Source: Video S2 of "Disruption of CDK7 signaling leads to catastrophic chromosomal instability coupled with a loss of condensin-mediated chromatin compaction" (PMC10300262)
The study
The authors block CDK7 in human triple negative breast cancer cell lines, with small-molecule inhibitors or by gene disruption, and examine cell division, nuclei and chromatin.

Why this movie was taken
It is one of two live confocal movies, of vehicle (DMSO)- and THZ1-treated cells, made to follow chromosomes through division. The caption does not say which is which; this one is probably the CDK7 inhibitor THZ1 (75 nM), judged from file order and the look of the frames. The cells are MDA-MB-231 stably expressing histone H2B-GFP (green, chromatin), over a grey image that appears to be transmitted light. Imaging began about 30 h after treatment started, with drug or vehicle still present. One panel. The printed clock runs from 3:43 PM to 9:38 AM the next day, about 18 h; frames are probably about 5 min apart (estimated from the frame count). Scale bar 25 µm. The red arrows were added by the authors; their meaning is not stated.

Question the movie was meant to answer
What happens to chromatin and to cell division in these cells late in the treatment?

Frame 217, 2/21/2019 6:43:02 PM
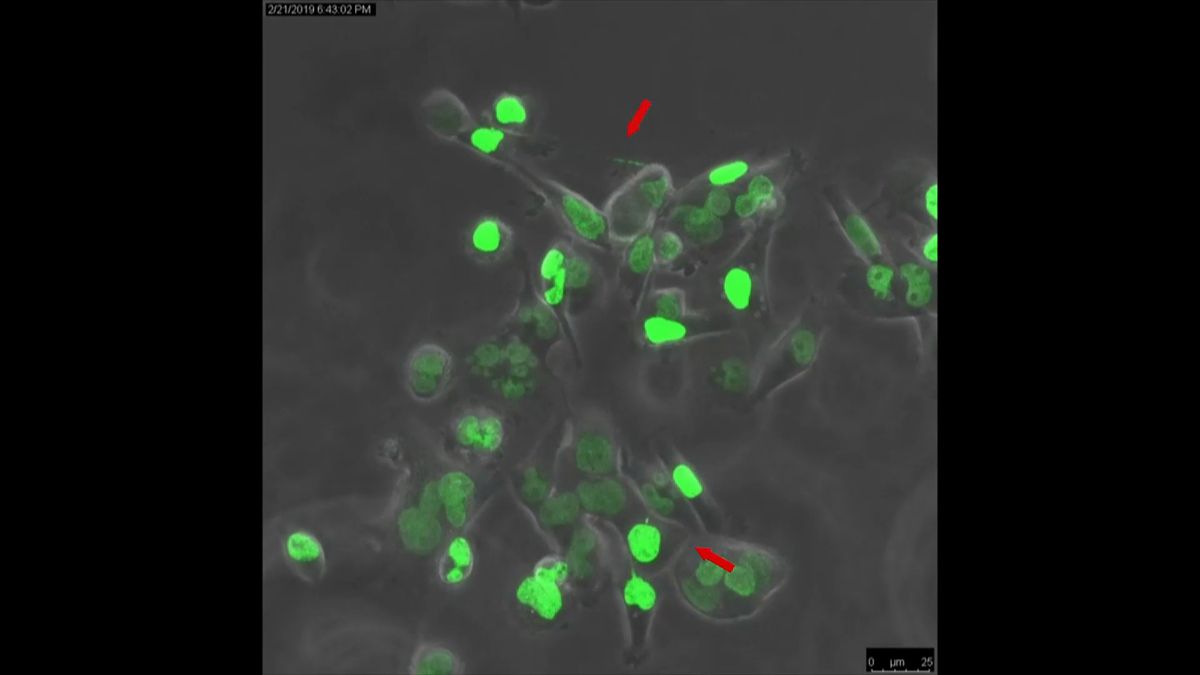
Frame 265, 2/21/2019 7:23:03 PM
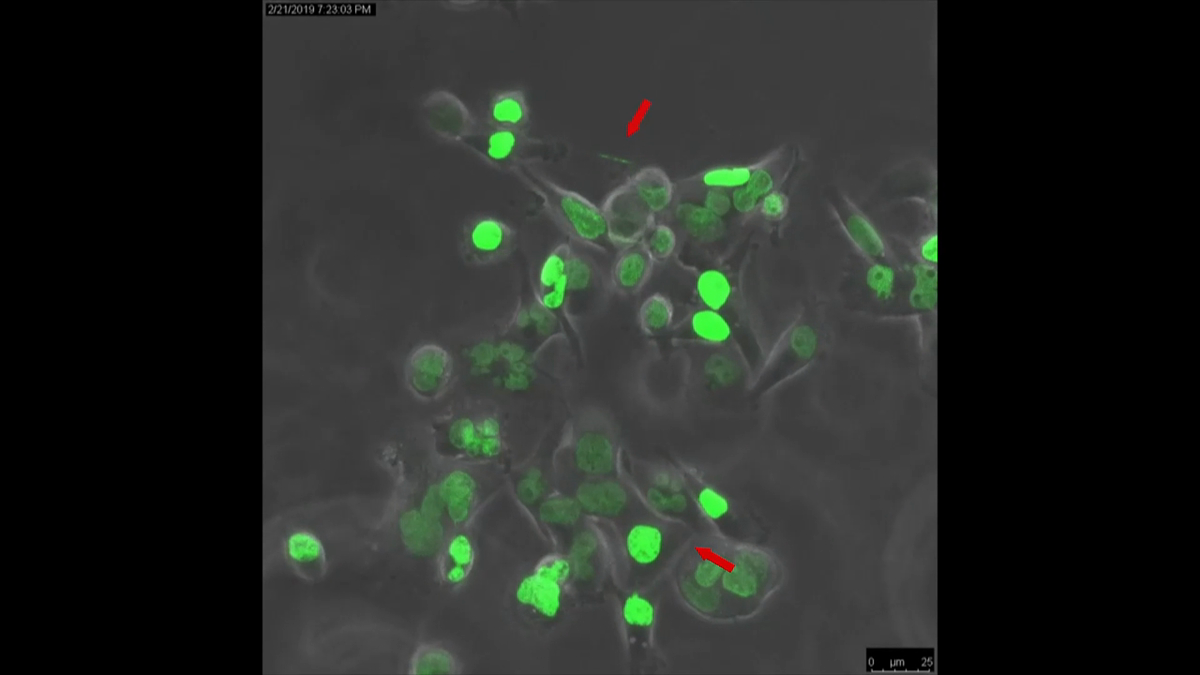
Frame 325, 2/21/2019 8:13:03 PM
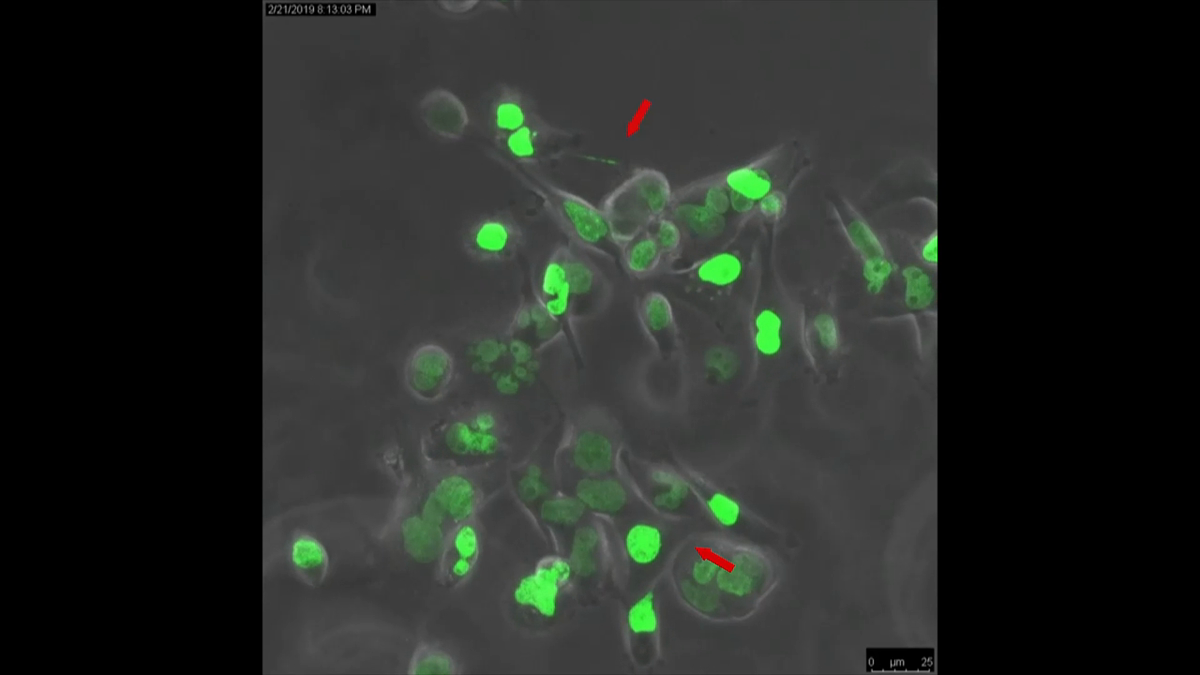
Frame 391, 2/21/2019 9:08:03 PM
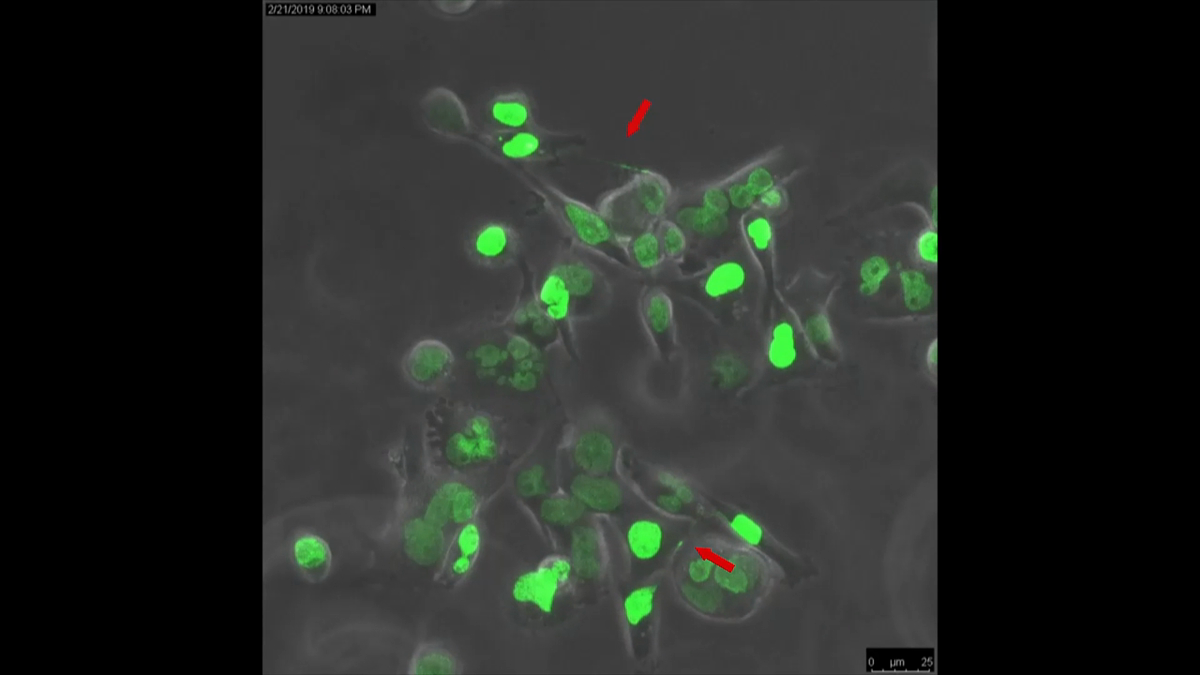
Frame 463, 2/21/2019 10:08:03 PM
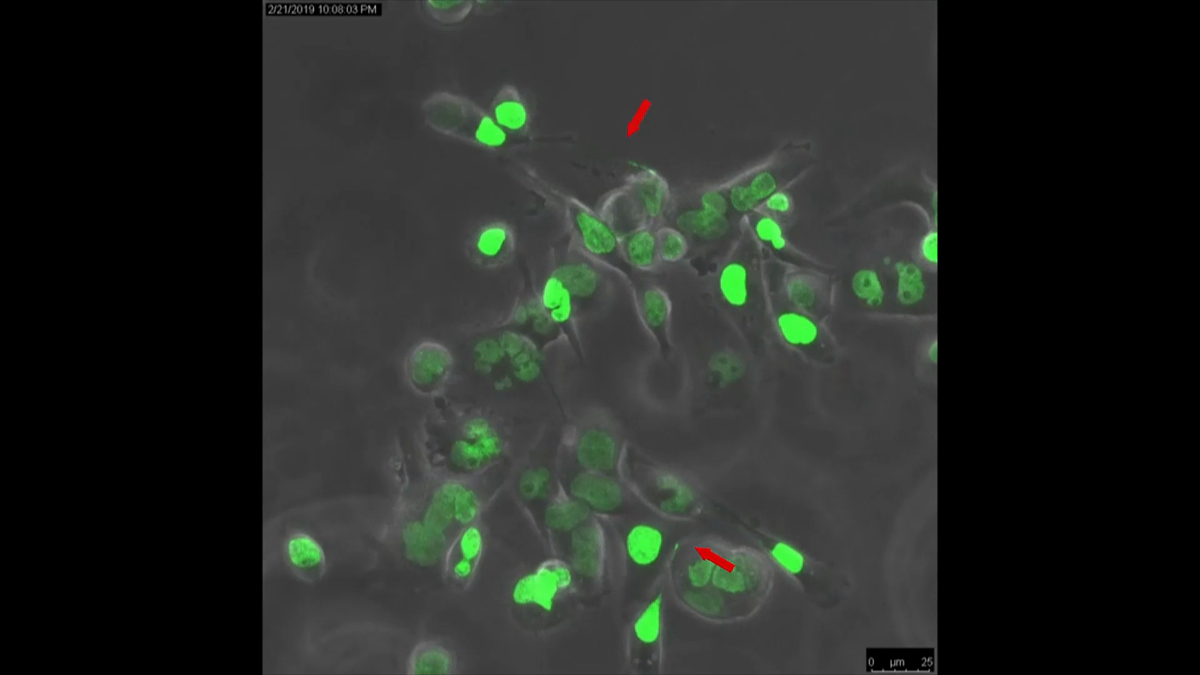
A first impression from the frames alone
A severed chromatin thread stays straight for hours and shuttles both ways between two cell groups. Frames: after both sister nuclei separate from it (by about 6:43 PM), the thread stays narrow and straight, at times beaded, until about 4:33 AM. It moves toward the vacuolated cell, jumps about 24 µm back around 10:23-10:38 PM, returns toward the vacuolated cell by 12:58 AM, then travels to the bright pair by about 3:13 AM. Established: a free chromatin end would be expected to recoil or be packed into a compact micronucleus. Inference: the thread may sit inside a thin membrane tube or process that keeps it stretched and carries it, so extranuclear chromatin could pass between cells. Bridge breakage is known; two-way travel of a persistent linear remnant is the unusual part.

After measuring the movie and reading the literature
Stretched chromatin bridge segment tugged between two cells
In one drug-treated culture of cancer cells, one beaded chromatin thread about 12.5 micrometres long kept its shape for about 11 hours while being carried tens of micrometres one way and back; it is most likely part of a stretched bridge pulled by moving cells, but whether it was cut loose could not be settled.

First, the limits. This is one thread in one field of one movie. Whether it is cut loose, and what carries it, needs a membrane label, a BAF reporter, z-stacks or laser cutting; none could be run here.

When sister cells fail to separate their chromosomes, a chromatin bridge can tie their nuclei together for hours. The first reader saw a thread that seemed severed yet stayed straight and travelled both ways between two cell groups.

The movement is real. The thread is there from the first frame, with median length 12.5 µm (105 of 110 tracked images exceeded 8 µm), a steady axis and the same bright stretches. Neighbouring debris hardly moves. Early, the thread goes 30.6 µm right as the right nucleus goes 25.8 µm and the left nucleus stays put. It rests at the vacuolated cell, glides 23 µm left over 25 min, returns, then moves to an upper-left bright cell, where it is last seen at frame 931. The '24 µm jump' is a glide over several images. It follows the withdrawal of nearby processes, a single coincidence.

Severance is not shown, and neither is an intact link. A faint strand runs leftward in frames 331-385. Measured along the axis it is significant in 2 of 4 time windows, before frame 350 and not after; to the right it is absent in 4 of 4, where bright cells confound the test. The authors' Fig 5A puts an arrowhead on this thread, with perhaps a faint leftward streak. Published work warns that histone reporters fade where a bridge is stretched (PMC7347108), so a gap in H2B-GFP is not proof of a break.

My reading is a dense segment of a stretched bridge, still linked on at least one side and hauled by moving cells (about 55%). A fragment cut at both ends in a tube (20%) or stuck outside cells (15%) remains open. Transfer into an unrelated cell is untested. The lower bridge in the same movie gives one comparison: a nucleus-attached strand with a bead at its tip stays extended for about 1.5 h, so lack of prompt recoil needs no special tube.

The control movie showed no such thread inside the field in 107 sampled images, but it is dimmer. The source paper already calls this a bridge and says long bridges were 'actively pulled between two cells'. What is left as new is the tracked two-way path and stable length of one segment. I found no match for that in a limited search.

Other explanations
(a) Fragment severed at both ends inside a membrane tube or process (first reader's idea), about 20%. For: dark gap from frame 1, no significant strand late, constant length. Against: leftward strand in frames 100-350; no tube seen in the aligned grey average, which had no positive control and so is not evidence of absence. (b) Severed chromatin outside cells, stuck to a retraction fibre or cell surface, about 15%: predicts the same movement; cannot be separated without a membrane label. (c) Debris or medium drift, about 2%: steady axis, still neighbours and co-movement with a nucleus speak against it. (d) Non-chromatin rod or DNA-free H2B, about 8%: H2B-GFP alone cannot exclude it; PMC6912571 (abstract only) reports DNA-independent H2B at the intercellular bridge. Codec artefact as cause is excluded by persistence in over 100 images, though bead detail may be sharpened by compression. Transfer of chromatin into an unrelated cell is untested: the thread leaves the vacuolated cell again, and which cells are sisters was not seen, as the division precedes the movie.

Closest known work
Nearest opened: PMC10300262 (source, passages), same thread marked as a bridge and bridges said to be pulled between cells; no tracking. PMC7347108 (opened, passages): interphase bridges persist many hours, stretch unevenly under actomyosin, histone reporters fail on stretched bridges, broken stubs persist, micronuclei are not an immediate result, partial SMC2 knockdown induces bridges; in the passages read no middle segment is followed moving both ways. PMC8505897 (opened, passages): gaps in mitotic bridges and retraction of broken ends. PMC11446916 (opened, passages): bridges lasting 1.2-14.7 h, with compact emerin-rich micronuclei after resolution. PMC6912571, PMC9143920 (abstracts only): H2B at the intercellular bridge; nucleic acid transfer in tunnelling nanotubes. Left as new: only the tracked two-way path and stable length of one H2B-bright segment over about 11 h.

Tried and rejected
Template matching locked on to the cell edge after about frame 450 and was replaced by left-end tracking. The first detector run returned no output and was rerun. Aligned grey averaging for a tube gave nothing distinct from H2B bleed-through and cell edges. The right-hand strand test was negative in 4 of 4 windows but confounded by bright cells. The drift check stopped at frame 850 on a missing file. Searches for isolated bridge fragments gave no match among returned titles and openings.

